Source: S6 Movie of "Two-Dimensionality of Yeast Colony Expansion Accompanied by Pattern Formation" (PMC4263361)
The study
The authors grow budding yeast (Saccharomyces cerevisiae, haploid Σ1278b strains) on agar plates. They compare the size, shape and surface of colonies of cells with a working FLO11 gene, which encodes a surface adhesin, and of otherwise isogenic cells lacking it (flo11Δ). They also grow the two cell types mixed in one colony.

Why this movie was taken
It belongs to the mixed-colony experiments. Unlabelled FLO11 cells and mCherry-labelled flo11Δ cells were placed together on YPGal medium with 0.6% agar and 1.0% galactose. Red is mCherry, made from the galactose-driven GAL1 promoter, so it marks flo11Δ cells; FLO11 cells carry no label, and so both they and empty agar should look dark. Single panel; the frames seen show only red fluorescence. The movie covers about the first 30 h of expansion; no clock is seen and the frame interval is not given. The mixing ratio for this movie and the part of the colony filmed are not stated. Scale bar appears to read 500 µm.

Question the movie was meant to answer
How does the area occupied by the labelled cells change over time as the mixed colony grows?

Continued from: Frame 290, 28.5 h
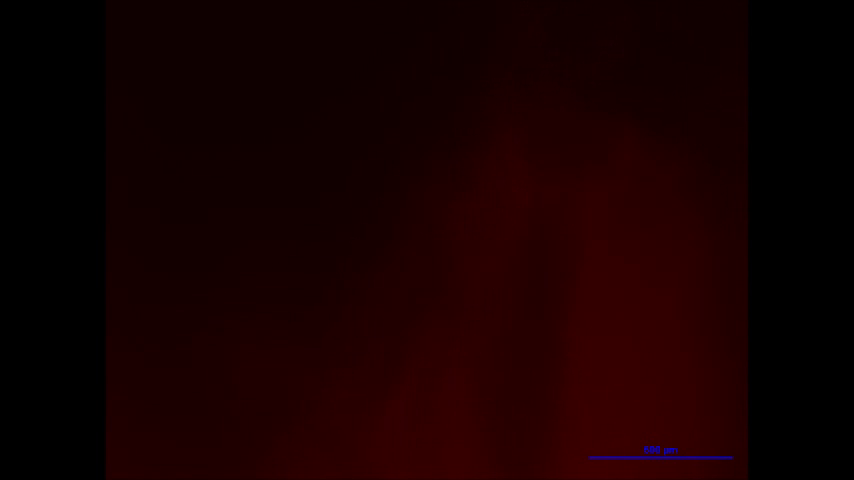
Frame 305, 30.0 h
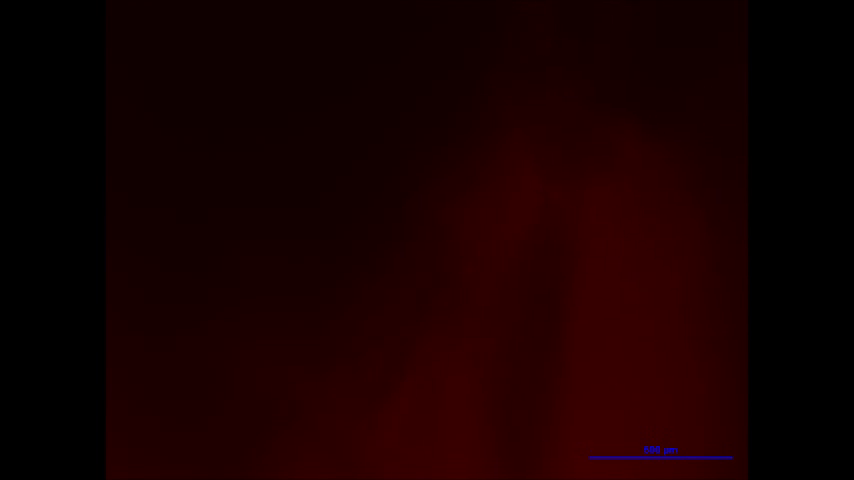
The flo11Δ cells seem to be filling in behind their rim more than taking new ground. Over 1.5 h mCherry gradually strengthens in both sectors, and the strongly labelled zone reaches up to about 180 µm farther out, while the peaks and notch floor hardly move. The earlier pace predicts about 60 µm. Layer thickening and reporter accumulation may contribute, but much of the gain is probably focus returning, since the lane's borders sharpen too. Haze at the start could also mask a small advance.

The lane, probably FLO11 cells, again tapers to a distinct tip, and weak mCherry still bridges it in this sharper view. That makes blur alone a poorer explanation for the bridge and strengthens the case that the flo11Δ sectors have joined, although a few hidden lane cells remain possible. The sector with the slanting flank brightens along its lane border, which leans perhaps 30 µm farther inward near the tip, as expected if it still presses on the lane.

Over 30 h, flo11Δ area rose, then probably slowed; their share of the rim remains unknown.

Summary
Two yeast types bud outward from a shared colony. The type at the rim claims fresh agar, and its descendants form sectors behind it. FLO11 cells carry a surface adhesin and flo11Δ cells lack it; galactose-driven mCherry shows only the latter. Between 0 and about 19 h, flo11Δ cells advanced as two sectors at roughly 45-50 µm/h while mCherry built up behind. An enclosed dark lane, probably FLO11 cells, narrowed at the rim from about 150 to 60 µm by 18.9 h, and weak signal bridged its tip by about 24-30 h, although joining is not proven. One sector's outer flank slanted steadily inward, so its share of the rim may have fallen even as its area grew. Sudden steps near 19.5, 21.1, 24.1 and 28.5 h were probably changes of focus; they make fronts and flanks jump by 100 µm or more and the lane look broader. Between the last two steps, one peak still advanced about 125-165 µm obliquely toward the notch, the other slowed, and weak mCherry spread beyond both to the edge of the field.

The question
The movie answers it partly. The area showing mCherry grew almost linearly, from about 0.2 to 1.7 mm² between 0.0 and 19.2 h (roughly 0.08 mm²/h at a low signal threshold). In the steady stretch from 24.1 to 28.3 h it rose more slowly, from 2.3 to 2.5 mm², and strongly labelled area hardly changed. The drop at 28.5 h happened in one step and does not show lost ground. Late slowing is uncertain because weak growth had reached the field's edge, part of one sector lay outside the field, and focus and accumulating reporter move any brightness threshold. FLO11 area and rim share cannot be measured without a second label.

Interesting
1. One flank slants toward the lane throughout, and from 24.1 to 27.9 h that sector's peak moves some 80-180 µm sideways while still advancing. Unlabelled FLO11 cells may spread faster along the rim; biofilm-forming yeast strains spread faster than smooth ones in single-strain colonies (PMC6010761). The other flank seems to draw in only at the 19.5 h focus step and later shifts slightly outward, so a wedge shrinking from both sides is not supported. Confidence: moderate for the slant, low for cause. Test: label both types, swap the labels, and include a neutral mixture of two FLO11 strains.

2. From about 24 h, weak, textured mCherry fills the notch and runs outward in streaks beyond the bright sectors. Thin flo11Δ growth may lie ahead of the bright front, or light may scatter in unlabelled FLO11 cells. Confidence: moderate that colony lies beyond the bright front, low for which cells. Test: bright-field beside two-label confocal stacks, with fixed beads in the agar.

3. The lane closes from its tip backward: after the rim pinches, it also narrows farther back, for example from about 190 to 140 µm between 24.1 and 28.3 h. flo11Δ cells may squeeze or overgrow a lineage that has lost the front. Confidence: low to moderate. Test: track labelled lane cells in focus-locked movies.

